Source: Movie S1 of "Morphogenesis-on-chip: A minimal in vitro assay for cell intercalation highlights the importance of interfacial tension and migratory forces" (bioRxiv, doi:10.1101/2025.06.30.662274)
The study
The authors confine groups of four cells (quadruplets) on small adhesive micropatterns to study cell intercalation, the exchange of neighbours between cells, outside a whole tissue. They tried several pattern shapes while designing the assay.

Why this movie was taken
It tests one of the early designs, a simple square. The cells should be MDCK epithelial cells, untreated as far as stated; the movie caption does not name them. The opening frame shows the patterns themselves as bright square outlines with a central dot; the methods describe patterns of fibronectin with fluorescent fibrinogen, on a non-adhesive background. Cells are then seen in greyscale, in what looks like phase contrast (not stated). Layout: one large panel at top left and 20 smaller panels, each a separate pattern. Panels can go black, presumably when their recording ends. A printed clock gives hours; the last frame reads 17:00 h. The frame interval is not stated. Scale bars 20 µm.

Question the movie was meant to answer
How do cells on a square pattern arrange themselves and behave over time, and is the arrangement reproducible between patterns?

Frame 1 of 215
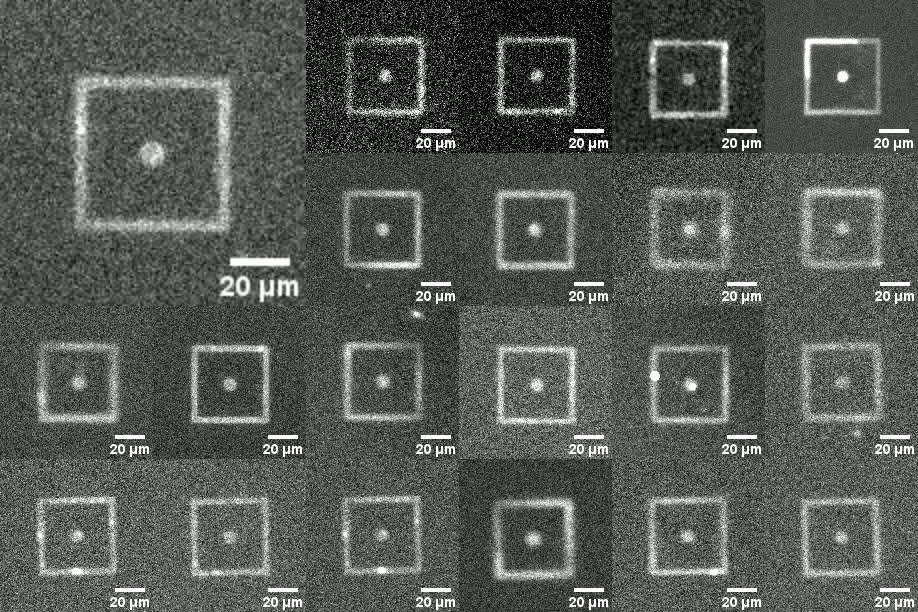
The system is a miniature epithelium: groups of four cells, probably MDCK, each confined to its own adhesive island. Such cells grip fibronectin through integrins and pull on it with actomyosin, while E-cadherin junctions bind them to each other and carry that tension between neighbours. In a tissue, four cells exchange neighbours when one contact shrinks to a point and a new one grows between the formerly separated pair. Four cells are the fewest that can do this, so a quadruplet isolates the process from pulling by surrounding tissue.

This frame shows only the fibrinogen-marked adhesive protein, so the cells' state cannot be judged yet. Each island offers a frame roughly 50 µm on a side and a few micrometres wide, plus a separate central dot. Cells should anchor along the edges and corners and span the non-adhesive gaps, and the dot probably gives them a foothold where they meet. A square favours no diagonal, so one cell per corner is a plausible arrangement, but the geometry alone does not dictate which opposite pair should touch. The geometry is nearly the same across all 21 panels, although labelling is uneven along some edges, so differences in later behaviour should come largely from the cells: their number, position, motility and division. Two bottom-row outlines match closely and are probably one island shown twice.

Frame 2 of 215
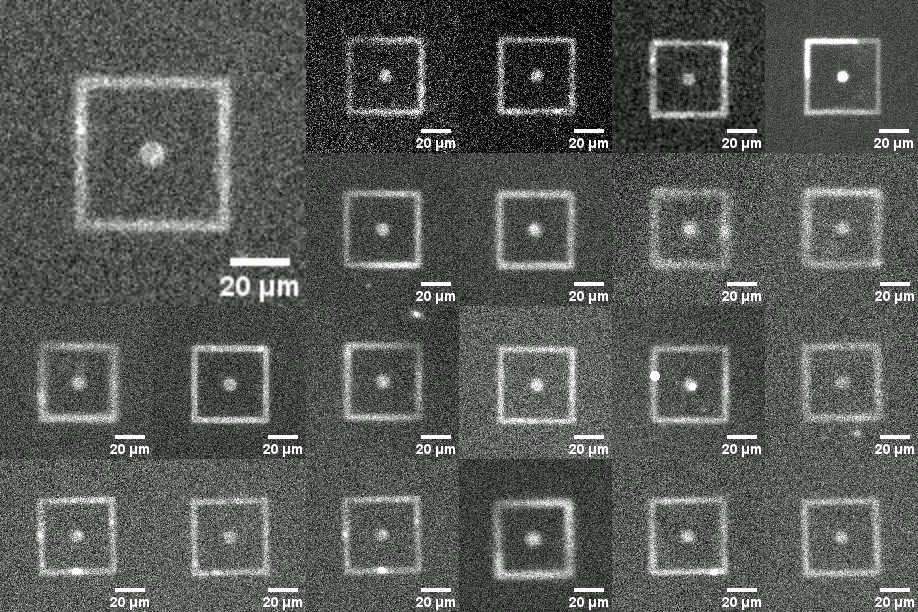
The cells remain out of view, and the adhesive islands are the same as before: the fibrinogen label keeps the same frame, central dot and uneven patches on every island. Even the grain of the image looks unchanged, so this is probably the same fluorescence picture held as an introduction, and no biological time need have passed. It therefore cannot tell us whether the protein is stable over hours, or whether cells later pull on it or remodel it.

What remains useful is the map of where integrins can engage, namely the perimeter and a dot a few micrometres across, with four non-adhesive gaps between. When the cells appear, the first things to establish are whether each island really carries four, whether each cell takes a corner, and whether their contacts meet near the dot or leave one opposite pair touching.

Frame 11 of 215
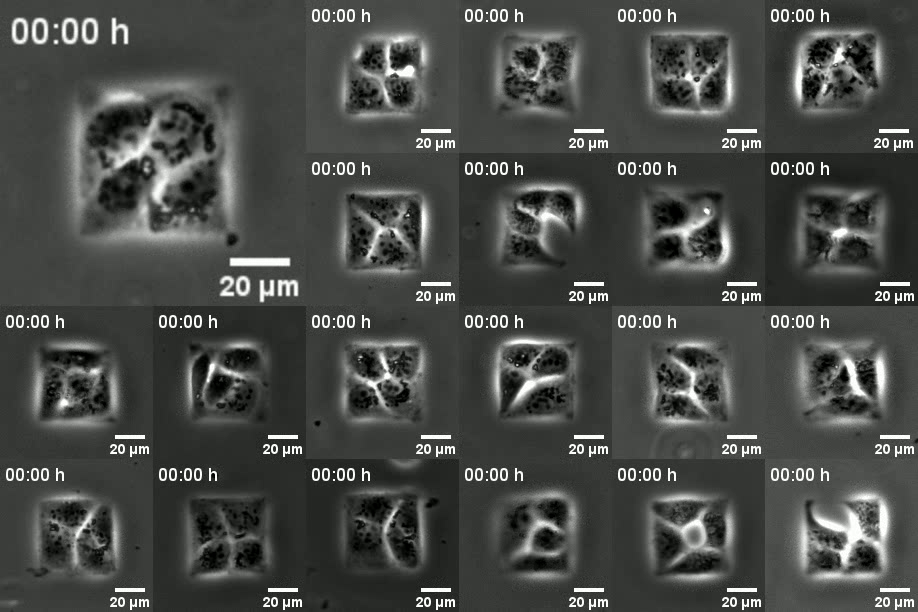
The cells have already settled at the clock's zero and built small epithelial sheets, so attachment and spreading came before recording. In most islands they bridge the non-adhesive gaps and fill the square, with thin margins drawn out to the corners, as expected if adhesions at the perimeter resist actomyosin tension.

The starting arrangement is not uniform. Many groups put roughly one cell in each corner; in the enlarged one, the upper-right and lower-left cells appear to share a short central contact. Another group has one cell per side, with contacts running toward the corners, so my corner expectation was too narrow: the square also permits this layout. In one island a compact cell is bordered by the others, perhaps poorly spread or preparing to divide. In another, a smooth, bright-ringed area without granules lies where the four cells should meet, which looks like a central gap rather than a cell.

Two others are incompletely covered, and their cells end in smooth concave free edges, probably contractile actin arcs strung between anchored points. Four cells cannot be confirmed everywhere, and one time point cannot show which arrangements are stable.

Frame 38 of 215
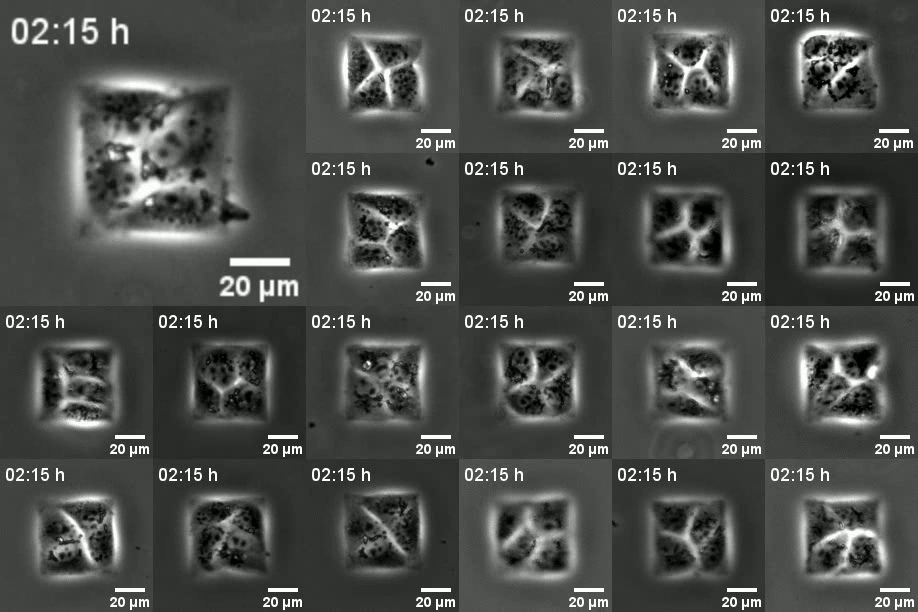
The quadruplets are rotating collectively while staying joined. In the enlarged group the contacts sweep counterclockwise: the cells go from one per corner to one per side by 00:45 and back to corners by about 01:10, a quarter turn in some 70 min, and average about 60° per hour to 02:15. Several smaller groups pass through the same two layouts, so corner and side arrangements are, at least in part, successive phases of one motion. Most groups turn, some clockwise and some counterclockwise.

Confined MDCK sheets on circles also rotate like a solid body, and do so less when cell–cell adhesion is lowered (PMC9943890). Rac-driven protrusions aligned front to rear through E-cadherin contacts are a probable drive here, though not imaged. The two sheets with free edges close within about an hour. In a third, a gap opens at the right edge and shifts to the top before sealing by 01:50, as if carried round with the cells. The ring-shaped area at the middle of another group shrinks to a bright point by 00:20, so it was a closing gap.

Rotation reorients the central contact without any neighbour exchange, so intercalation can be judged only by tracking cell identity. One group now stacks three cells beside a tall one, so layouts remain variable.

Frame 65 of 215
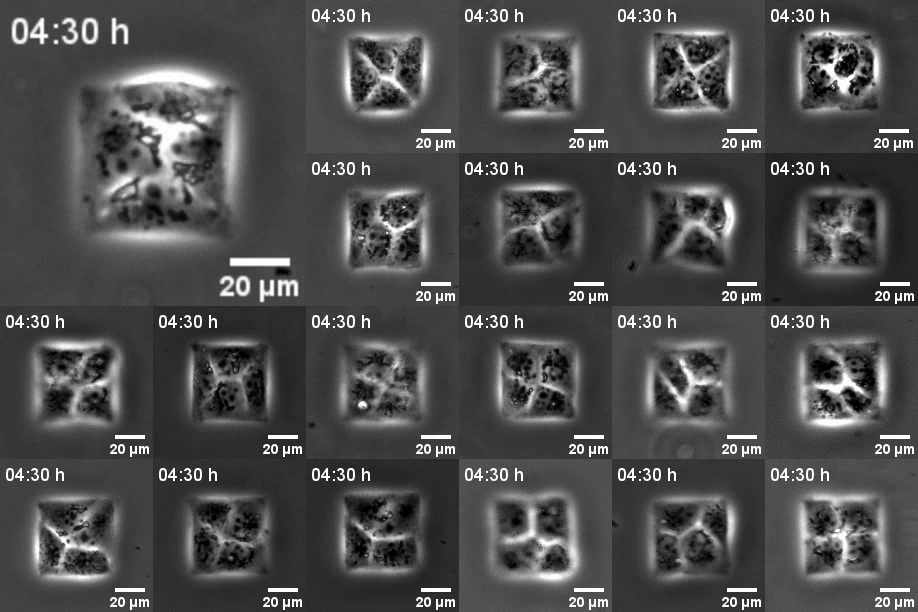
The quadruplets keep rotating as cohesive units, and turning now looks like their sustained behaviour rather than a phase of settling in. In the enlarged group, the bottom cell passes along the right side to the top, a counterclockwise half turn in about two hours, and the refractile pockets travel with it. The same two cells stay in touch at the centre, so this is rotation without neighbour exchange. A lower group's long diagonal contact instead swings clockwise between 02:15 and 03:20, which suggests that each group picks its own direction, probably through its own Rac-driven front–rear polarity.

One third-row group, however, does begin to exchange neighbours. Its top and bottom cells touch, keeping left and right apart. From about 04:00 the bottom cell narrows to a wedge and slides clockwise toward the upper-left edge, pushing in between the left and top cells. By 04:30 it has all but left the bottom edge, and the left and right cells close beneath it. A cell that moves its grip along the adhesive edge could exchange partners this way, at the perimeter rather than through a shrinking central contact.

The three-beside-one stack rearranges to one cell per corner by 04:30. It need not have exchanged neighbours, since the tall and middle cells already shared the central contact.

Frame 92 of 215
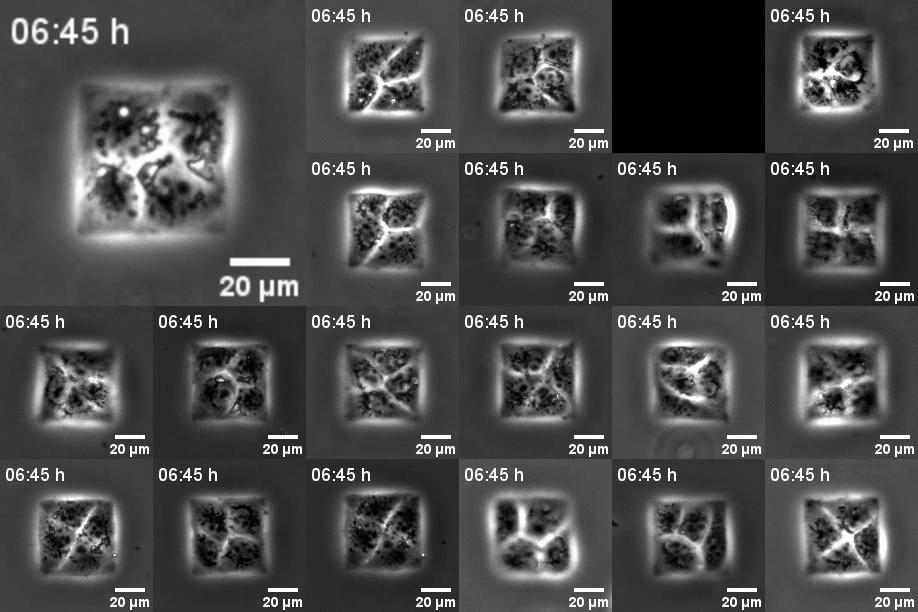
The quadruplets are still turning, but typically more slowly and less alike. In the enlarged group, the left cell passes along the bottom to the lower right, at about 50° per hour and still counterclockwise. The same opposite pair keeps the central contact, now joining upper left to lower right, so E-cadherin adhesion probably holds this pairing while the whole sheet turns.

The third-row group completes its exchange. By about 04:40 the wedge cell fills the upper-left corner, and by 05:05 the left and right cells share a contact some 15 µm long, while the left and top cells no longer touch. The same manoeuvre then restarts: the tall cell at the bottom lifts off that edge and by 06:35 its tip has reached the left edge. Persistent clockwise crawling of individual cells would explain why it recurs.

In a bottom-row group, a cell recognisable by its paired dark nucleoli lay outside the short central contact at about 01:15. After hours near a fourfold meeting point, it now shares a lengthening contact with the opposite cell, so the touching pair has apparently switched. In vivo, such vertices often delay exchange (PMC11500814). Two other bottom-row panels are the same island shown about 10 min apart, so they count once. One record has ended; its cause is not shown.

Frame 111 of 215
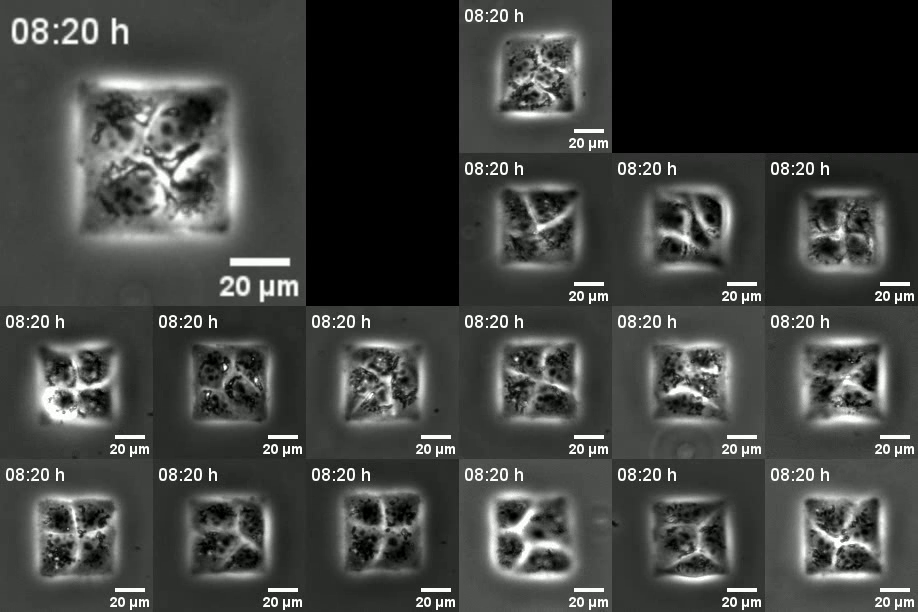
The enlarged quadruplet is still turning counterclockwise, at nearly 60° per hour. Its lower-right cell passes along the right side to the upper right, a quarter turn in roughly 1 h 35 min, and the central contact now joins upper right to lower left, where a rigid turn would carry the earlier pair. These cells keep their neighbours while moving past the adhesive edge; E-cadherin adhesion probably resists shear between them.

Direction is not fixed for every group. The island shown twice in the bottom row turns clockwise until about 06:50 and then counterclockwise, so its shared polarity can flip while the cells stay joined. The third-row group finishes a second exchange: its wedge cell now occupies the left edge, and between about 06:55 and 07:25 the bottom and right cells gain a long contact as the left cell separates bottom from top. Another group turns from side to corner layout and back while staying nearly fourfold, perhaps with two opposing pairs balanced near the threshold of exchange.

In a further group, the lower-left cell gains a bright, rounded margin by 08:20, perhaps retraction or early mitotic rounding; no division is seen. Three more records have ended, so if stopping reflects division or cell loss, the remaining groups are a biased sample.

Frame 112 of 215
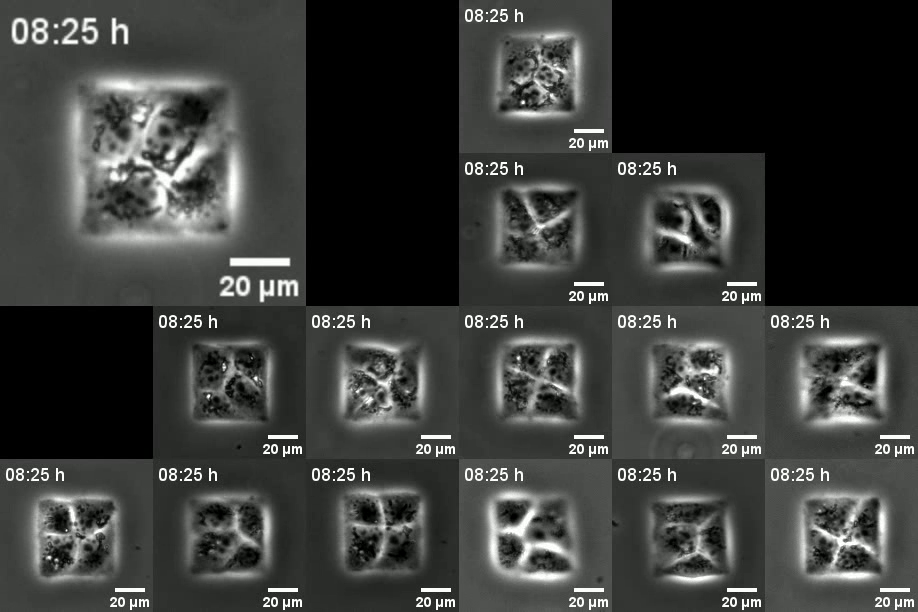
The surviving quadruplets barely change in five minutes, as expected if contacts turn over hours. The enlarged group keeps the same central pairing, while refractile spots brighten along its left contact, probably fluid or vesicles shifting between or over the cells faster than the junctions themselves move.

The informative change is which records stop. The group with the bright, rounded lower-left cell ends immediately after that cell had drawn in from its corner, leaving a faint, thin margin behind. Entry into mitosis is the likeliest reading: the cell loosens its matrix adhesions and stiffens its actomyosin cortex, becoming thicker and so brighter in phase. Detachment before death could look similar, and no division is shown. The timing supports the earlier suspicion that recording stops when the group may cease to be a quadruplet. A second group, nearly fourfold at 08:20, ends without such obvious rounding, so that rule is not established. Fifteen panels remain, weighted toward groups that stay intact.

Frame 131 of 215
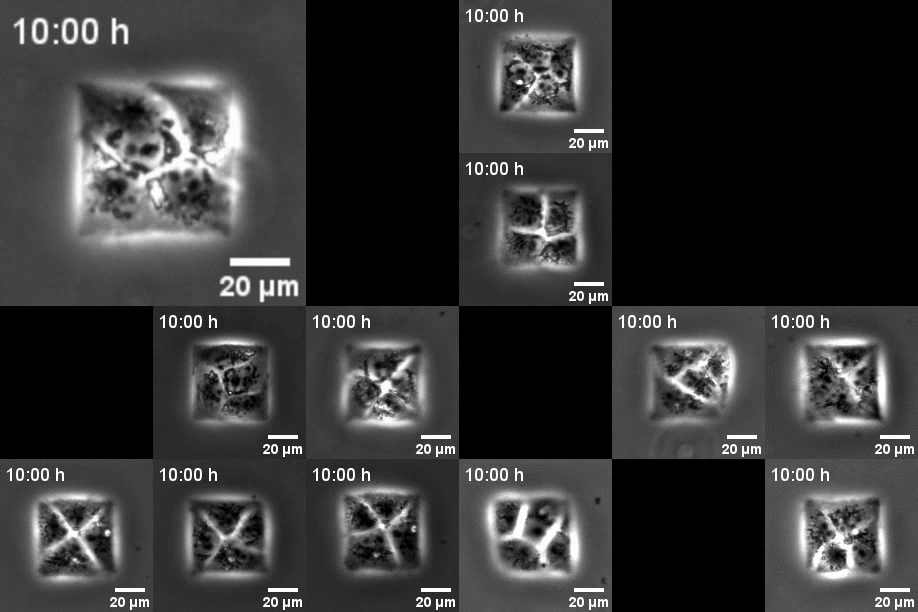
The enlarged quadruplet completes another counterclockwise quarter turn in about 1 h 35 min, with no sign of neighbour exchange. Refractile pockets on the top and left contacts move to the left and bottom ones, and the central contact now joins the upper-left and lower-right cells, where the earlier pair should have been carried. E-cadherin junctions are probably turning over enough to reshape while holding that pairing. Another group stays near one layout until about 09:30, then turns from side to corner layout in roughly 30 min, so rotation comes in pauses and bursts.

Cell state limits how long groups last. In the bottom-right group, one cell rounds up with a bright margin within 15 min, probably entering mitosis. Three more records end: one after a cell becomes compact and lens-shaped, another after its upper margin pulls inward, suggesting weakened adhesion or greater contractility, and the third without obvious rounding. Retraction therefore joins possible division as a plausible stopping cause, and twelve panels remain.

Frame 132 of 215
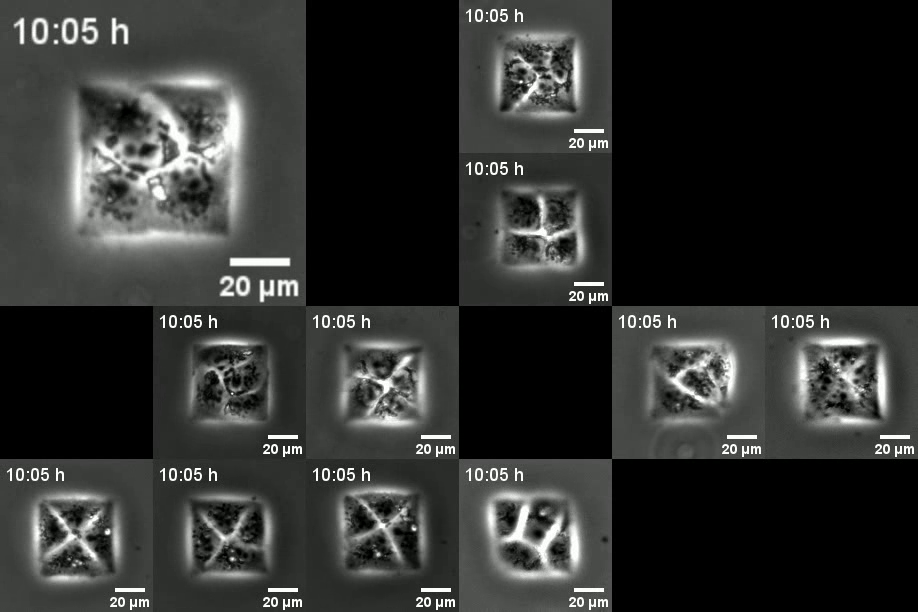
The cells' arrangement hardly changes in these five minutes, as expected for junctions that reshape over hours. The enlarged quadruplet keeps its upper-left and lower-right cells paired. Its right contact and the adjoining margin become less refractile, probably because trapped fluid or a small membrane bulge shifted, without moving the junctions.

The informative change is that the bottom-right group's record ends one time point after its lower cell was seen rounded, with a bright margin. This is the second group to stop right after such rounding, which strengthens the link between stopping and probable mitotic entry, since a division would make five cells. Still, no chromosomes or daughter cells are seen, and other groups ended without rounding.

Bright margins alone are weak evidence of mitosis: one group in the third row loses much of the glare around its lower cell and continues. Eleven panels remain, so later behaviour increasingly describes groups that stay intact.

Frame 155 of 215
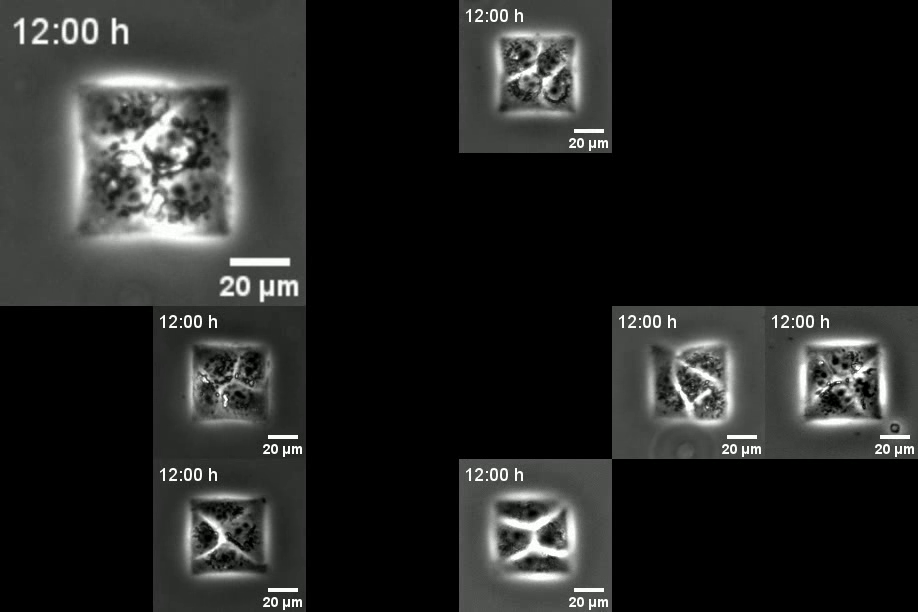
The surviving quadruplets keep rotating, each in its own direction. The enlarged group makes roughly another counterclockwise quarter turn, passing through one cell per side near 11:00; its central contact now joins upper right to lower left, again where rigid rotation would carry the same pair. It took nearly two hours, so turning is slowing. A bottom-row group turns clockwise, its touching pair moving from top and bottom to left and right. Probably Rac-driven polarity differs between groups while E-cadherin holds neighbours together.

The third-row group exchanges neighbours again. Between about 10:15 and 11:05 its wedge-shaped cell reaches the right edge and parts the upper and right cells, while the right cell slides down and meets the lower-left one. Cells there keep moving clockwise past one another instead of turning as one unit.

Four records end, leaving seven panels. One follows a compact lower-right cell, another a pulled-in right margin. The top-row group shows round rims enclosing dark spots, but similar outlines were already there hours before, so they are probably nuclei with nucleoli rather than rounded cells. The two lookalike bottom-row records match all the way through with a delay of about 10 min, which makes them one island; two of the four endings are therefore the same event or cut.

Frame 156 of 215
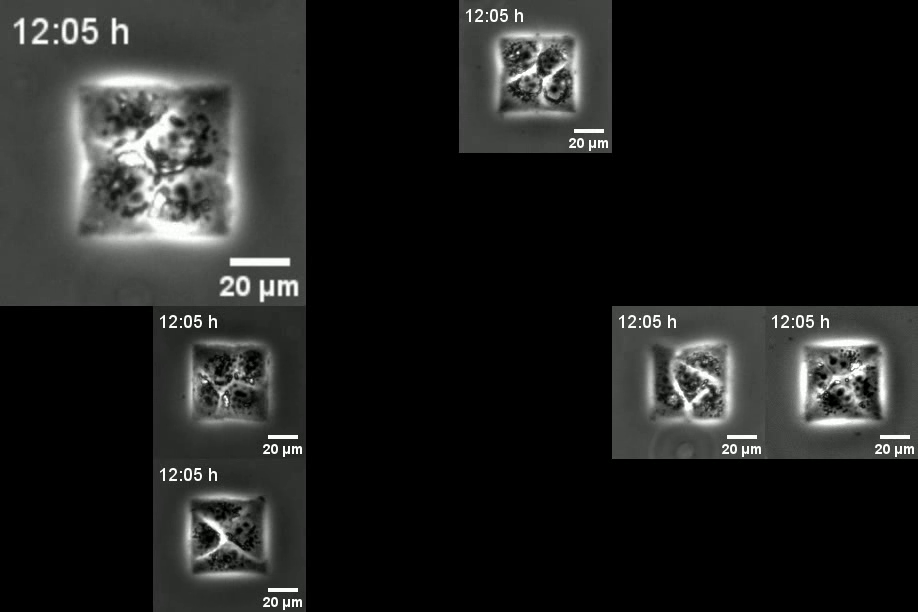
The remaining quadruplets keep their pairings over these five minutes, so this is a pause on the scale of junction remodelling rather than a new phase. In the enlarged group, the upper-right and lower-left cells still share the central contact. Its left margin dips slightly where two cells meet, probably because actomyosin along that contact pulls on a stretch of free edge, though the shift is small. One third-row group holds a three-beside-one layout, with a tall cell spanning the left side, so the square still does not impose a single arrangement.

A bottom-row record ends with its left and right cells still touching through a short central contact and no cell clearly rounded. Its thick, bright contacts suggest taller or contracted cells, but division is not shown. This is another ending that mitotic rounding does not explain, and a planned end of recording remains possible. Six panels are left, too few to judge reproducibility at late times.

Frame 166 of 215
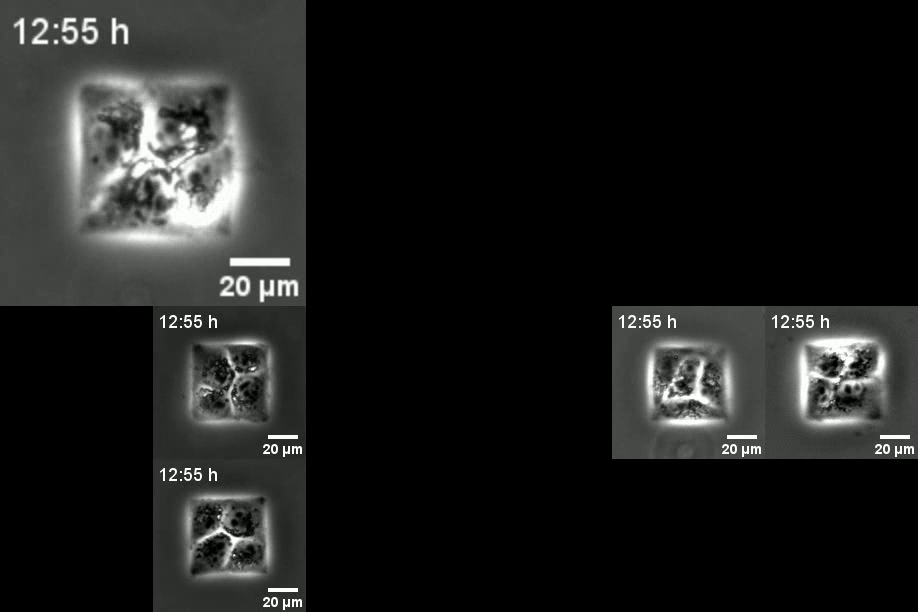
All five surviving quadruplets still hold together, but one reshuffles its cells. In the third-row group with the tall left cell, the central wedge cell pushes up to the top edge between the left and top cells, and lets go of the right edge. By 12:20–12:30 the top cell, which has moved down the right side, meets the lower cell along a new contact, and the left and top cells are parted. The movement is clockwise and the left cell stays on the left, so this is another neighbour exchange rather than rigid turning. A bottom-row group turns counterclockwise from side to corner layout.

The enlarged group turns about 25° counterclockwise at a fairly steady pace, and the same pair apparently stays in touch. The notch in its left margin travels with the contact toward the lower-left corner, which supports the idea that a contractile junction pulls on the free edge. Its lower-right margin brightens strongly, perhaps through retraction or rounding; no division is seen.

The top-row record ends after 12:20. Its persistent round rims enclose dark nucleolus-like spots and are probably nuclei, so they give no sign of mitotic rounding.

